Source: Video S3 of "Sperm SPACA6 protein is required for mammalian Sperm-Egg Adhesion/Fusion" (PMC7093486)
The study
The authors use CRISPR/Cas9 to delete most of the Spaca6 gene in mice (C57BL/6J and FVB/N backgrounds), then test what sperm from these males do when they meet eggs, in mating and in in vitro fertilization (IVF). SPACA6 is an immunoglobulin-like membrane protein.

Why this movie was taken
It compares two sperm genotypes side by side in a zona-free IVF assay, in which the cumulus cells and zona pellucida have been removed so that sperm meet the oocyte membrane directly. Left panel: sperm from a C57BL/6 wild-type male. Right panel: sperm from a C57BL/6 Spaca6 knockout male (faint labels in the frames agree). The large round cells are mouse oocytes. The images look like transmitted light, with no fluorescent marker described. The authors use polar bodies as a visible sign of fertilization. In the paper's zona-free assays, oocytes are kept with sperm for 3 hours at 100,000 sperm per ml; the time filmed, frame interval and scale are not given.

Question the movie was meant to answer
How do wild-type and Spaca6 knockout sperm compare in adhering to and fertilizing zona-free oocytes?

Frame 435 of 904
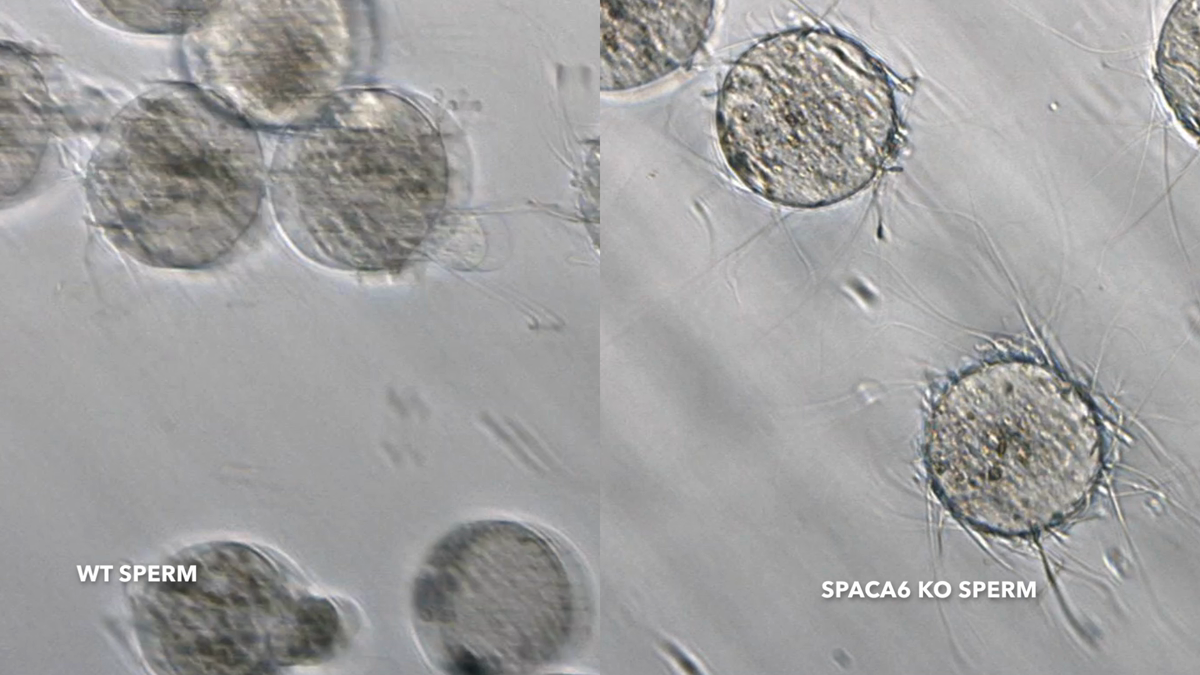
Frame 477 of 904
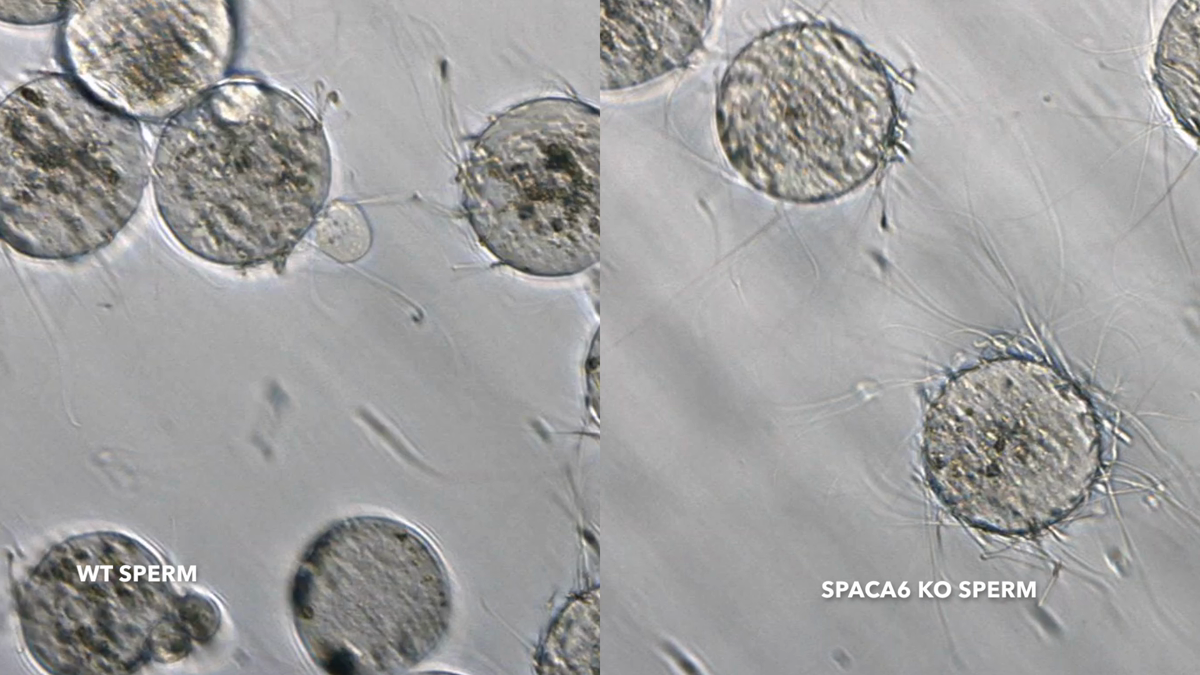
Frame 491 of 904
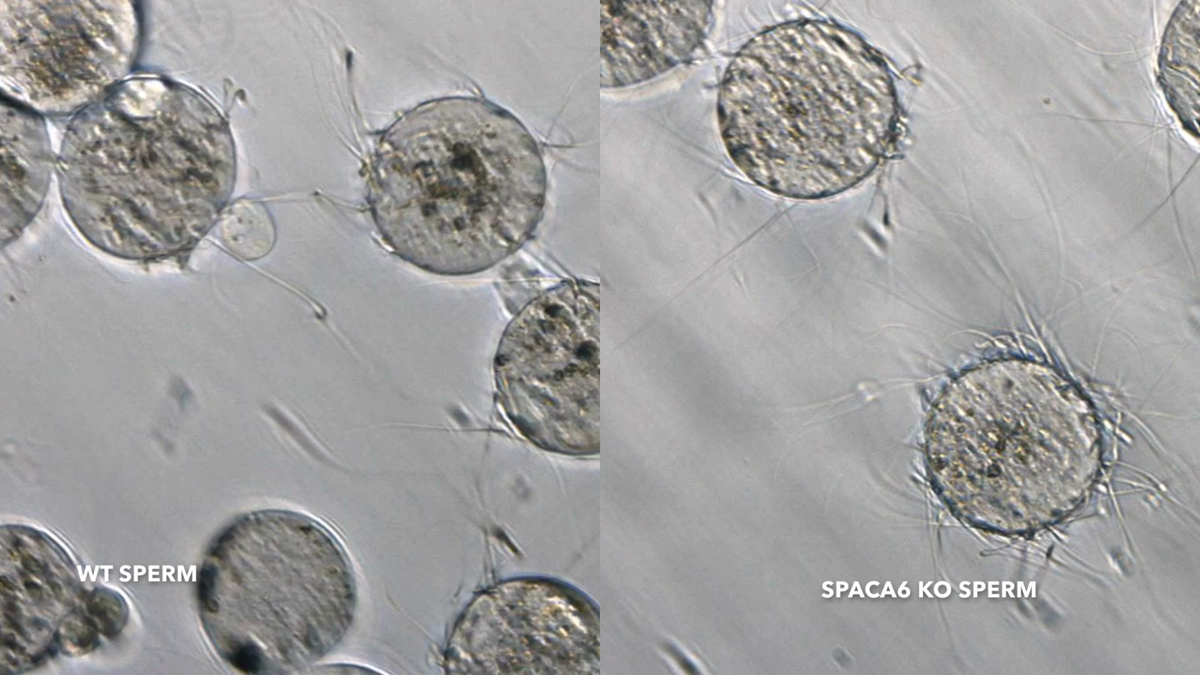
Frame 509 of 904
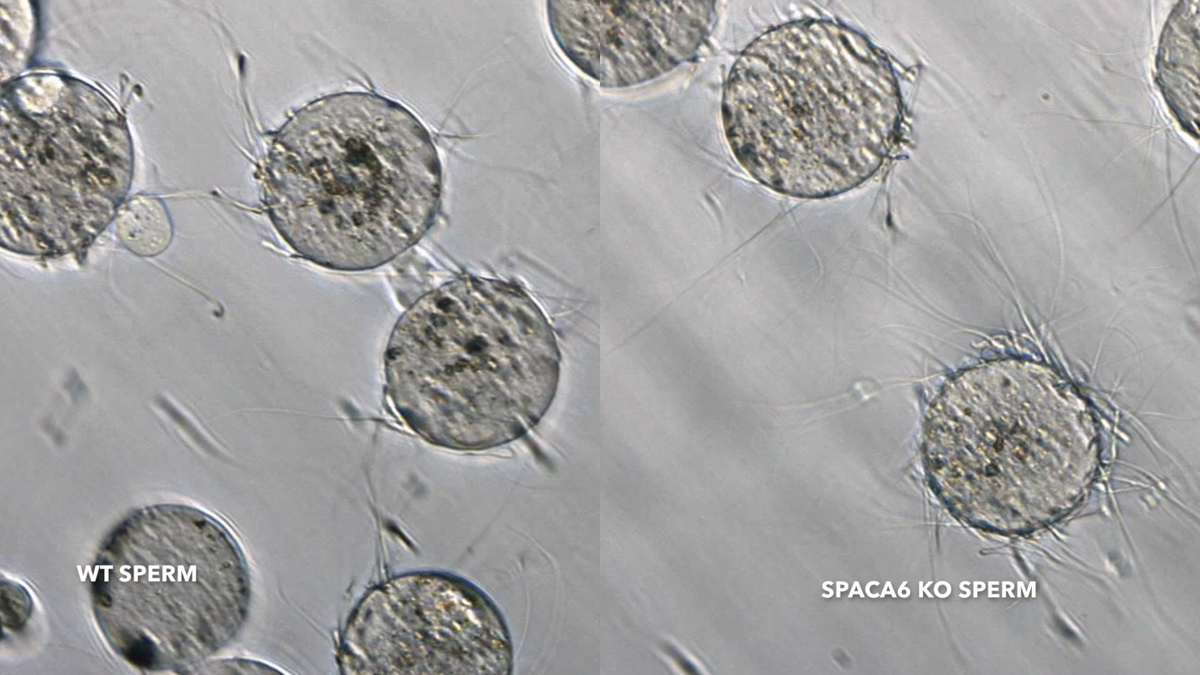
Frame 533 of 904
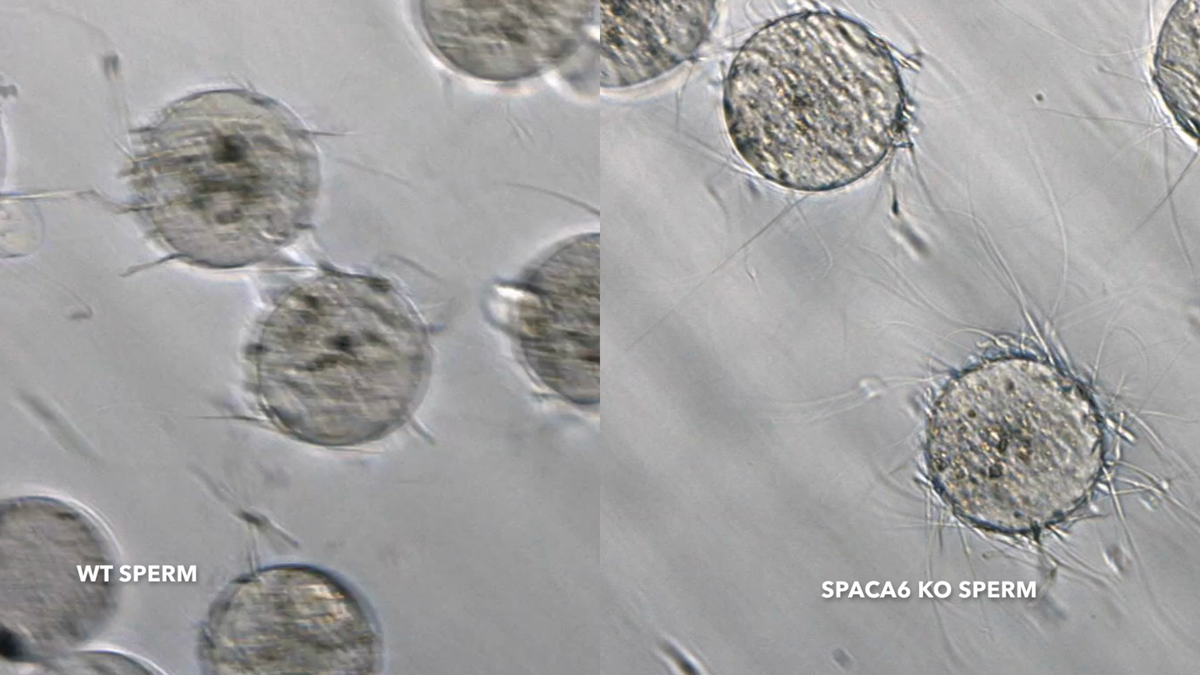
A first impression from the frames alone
One wild-type egg carries two separate polar-body candidates. Seen: a membrane-bound body with sparse granules, about a third of the egg's width, sits at the margin, and a second clear, rounded area persists at the upper edge of the same egg. Known: a fertilized egg that kept its first polar body has two. Inference: if both bodies are polar bodies, this egg would be better evidence of restarted meiosis than any egg with one. The granular body looks large for a second polar body, so a fragment, a bleb from zona removal or a retained first polar body are alternatives. The clear area could be a vacuole, a fertilization cone or an optical effect of the overlapping neighbour.

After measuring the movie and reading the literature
Egg's bright patch also seen without fertilization
One mouse egg mixed with normal sperm has a small granular body at its side and a bright round patch under its upper edge, but a similar patch appears in one egg mated with sperm that could not fertilize, so the patch cannot be counted as a second polar body without DNA staining.

The test that would settle this, DNA and actin staining through the depth of the egg, cannot be run on the movie. What follows narrows the question but does not close it.

After fertilization a mouse egg pushes out a second polar body; if the first is still attached, it can show two. The first reader proposed that one egg in the wild-type panel might be such a case.

Both structures are there, in one egg. A membrane-bound body with sparse granules sits outside the lower right edge, about one third of the egg's width. A bright textured patch lies just inside the upper edge, about a quarter of its width. Both keep their place while the stage moves hundreds of pixels, and the patch stays 60-73 grey levels above the egg's median.

Is the patch tied to fertilization? In Video S1, from matings with Spaca6 knockout males where 0 of 35 eggs was fertilized, 1 of 6 scored eggs has a similar patch, equally bright (61-74), textured and dark-edged; the other five reach 18-25. In the wild-type panel it is 1 of 8 scored eggs, the target itself. So a patch of this kind probably does not need fertilization. Against leaning on this: it is a single egg, its patch is smaller, it still has its zona, it was not stained, and the matched zona-free knockout panel shows 0 of 2.

Could the patch be a polar body lying over the egg? A body overlapping another wild-type egg (frame 627) does not give a bright interior disc, so the appearances differ, but this also shows that brightness cannot exclude an overlapping polar body. The out-of-focus neighbour is an insufficient cause: another egg beneath it lacks the rounded patch (40 versus 70). A fertilization cone should bulge, and none is seen.

The granular body is compatible with a second polar body; two other wild-type bodies are of similar size. A retained first polar body, fragment or bleb is not excluded.

The paper's legend already uses polar bodies in this movie as a sign of fertilization, while its rates rest on DAPI-stained sperm heads, about 97% for wild-type zona-free eggs. One ambiguous egg does not strengthen that. The closest opened paper, PMC2746308, describes eggs with a polar body and a polar-body-like cone.

Conclusion: seen, two fixed structures on one egg. Untested, what they are. Two polar bodies, about 20%; one body plus an unrelated refractile patch, about 65%. Ordinary biology either way.

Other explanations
(1) Two polar bodies on one egg, about 20%. For: the S1 patch may be a first polar body lying over the egg, and bodies do overlap egg edges in this dish (2 WT eggs, frames 627 and 445). Against: in the one such egg that could be scored, frame 627, the overlapping body is not a bright interior disc (egg peak 23, elsewhere), so overlap need not look like the target patch; but this also means the brightness test cannot detect or exclude an overlapping polar body. PMC9337984 states that the mouse first polar body degenerates soon. (2) Fertilization cone, about 10%. For: fertilized mouse eggs raise polar-body-like cones (PMC2746308). Against: cones protrude, no bulge is seen at the patch, and a similar patch occurs in 1 of 6 S1 eggs. (3) Optical effect of the overlapping out-of-focus neighbour, about 5%. Against: the left egg under the same neighbour peaks at 40 versus 70 with no rounded patch, and the S1 egg has no overlapping egg. Relative motion could not test it, as neighbour and target move together within a few px wherever the match is good. (4) Granular body is a fragment, a bleb, or from another egg: not excluded and compatible with the main reading.

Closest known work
Nearest: PMC2746308 (passages opened): in fertilized mouse eggs maternal chromosomes give the second polar body while sperm chromatin raises a polar-body-like cone that does not pinch off. Same: one egg with two polar-body-like structures; differs: identified by DNA and actin stain. Also passages opened: PMC3636221, zona-free mouse IVF with second polar body extrusion recorded alongside DAPI-stained sperm heads; PMC7864974, male pronucleus in the cone; PMC9337984, first polar body degenerates soon, second persists; PMC7261011, gamete-fusion knockouts, fertilization scored by pronuclei; PMC3179692, second polar body mechanics. Nothing is left as new beyond one unstained example.

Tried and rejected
Relative motion of patch and neighbour: uninformative. Ring scan used some misaligned circles and is used only for the target's time course. Positive control with a known overlapping body (frame 627): the brightness test did not flag it, so it cannot exclude an overlapping polar body; an attempt at frame 567 was misplaced and is discarded. Lower WT eggs at 445, 641 and 671: search contaminated by the caption or misfitted circle, discarded. The argument that the granular body is too large for a second polar body was not upheld. My earlier wording that the S1 egg was decisive is withdrawn: it is one egg and smaller in patch size. No scale bar, so no micrometres.

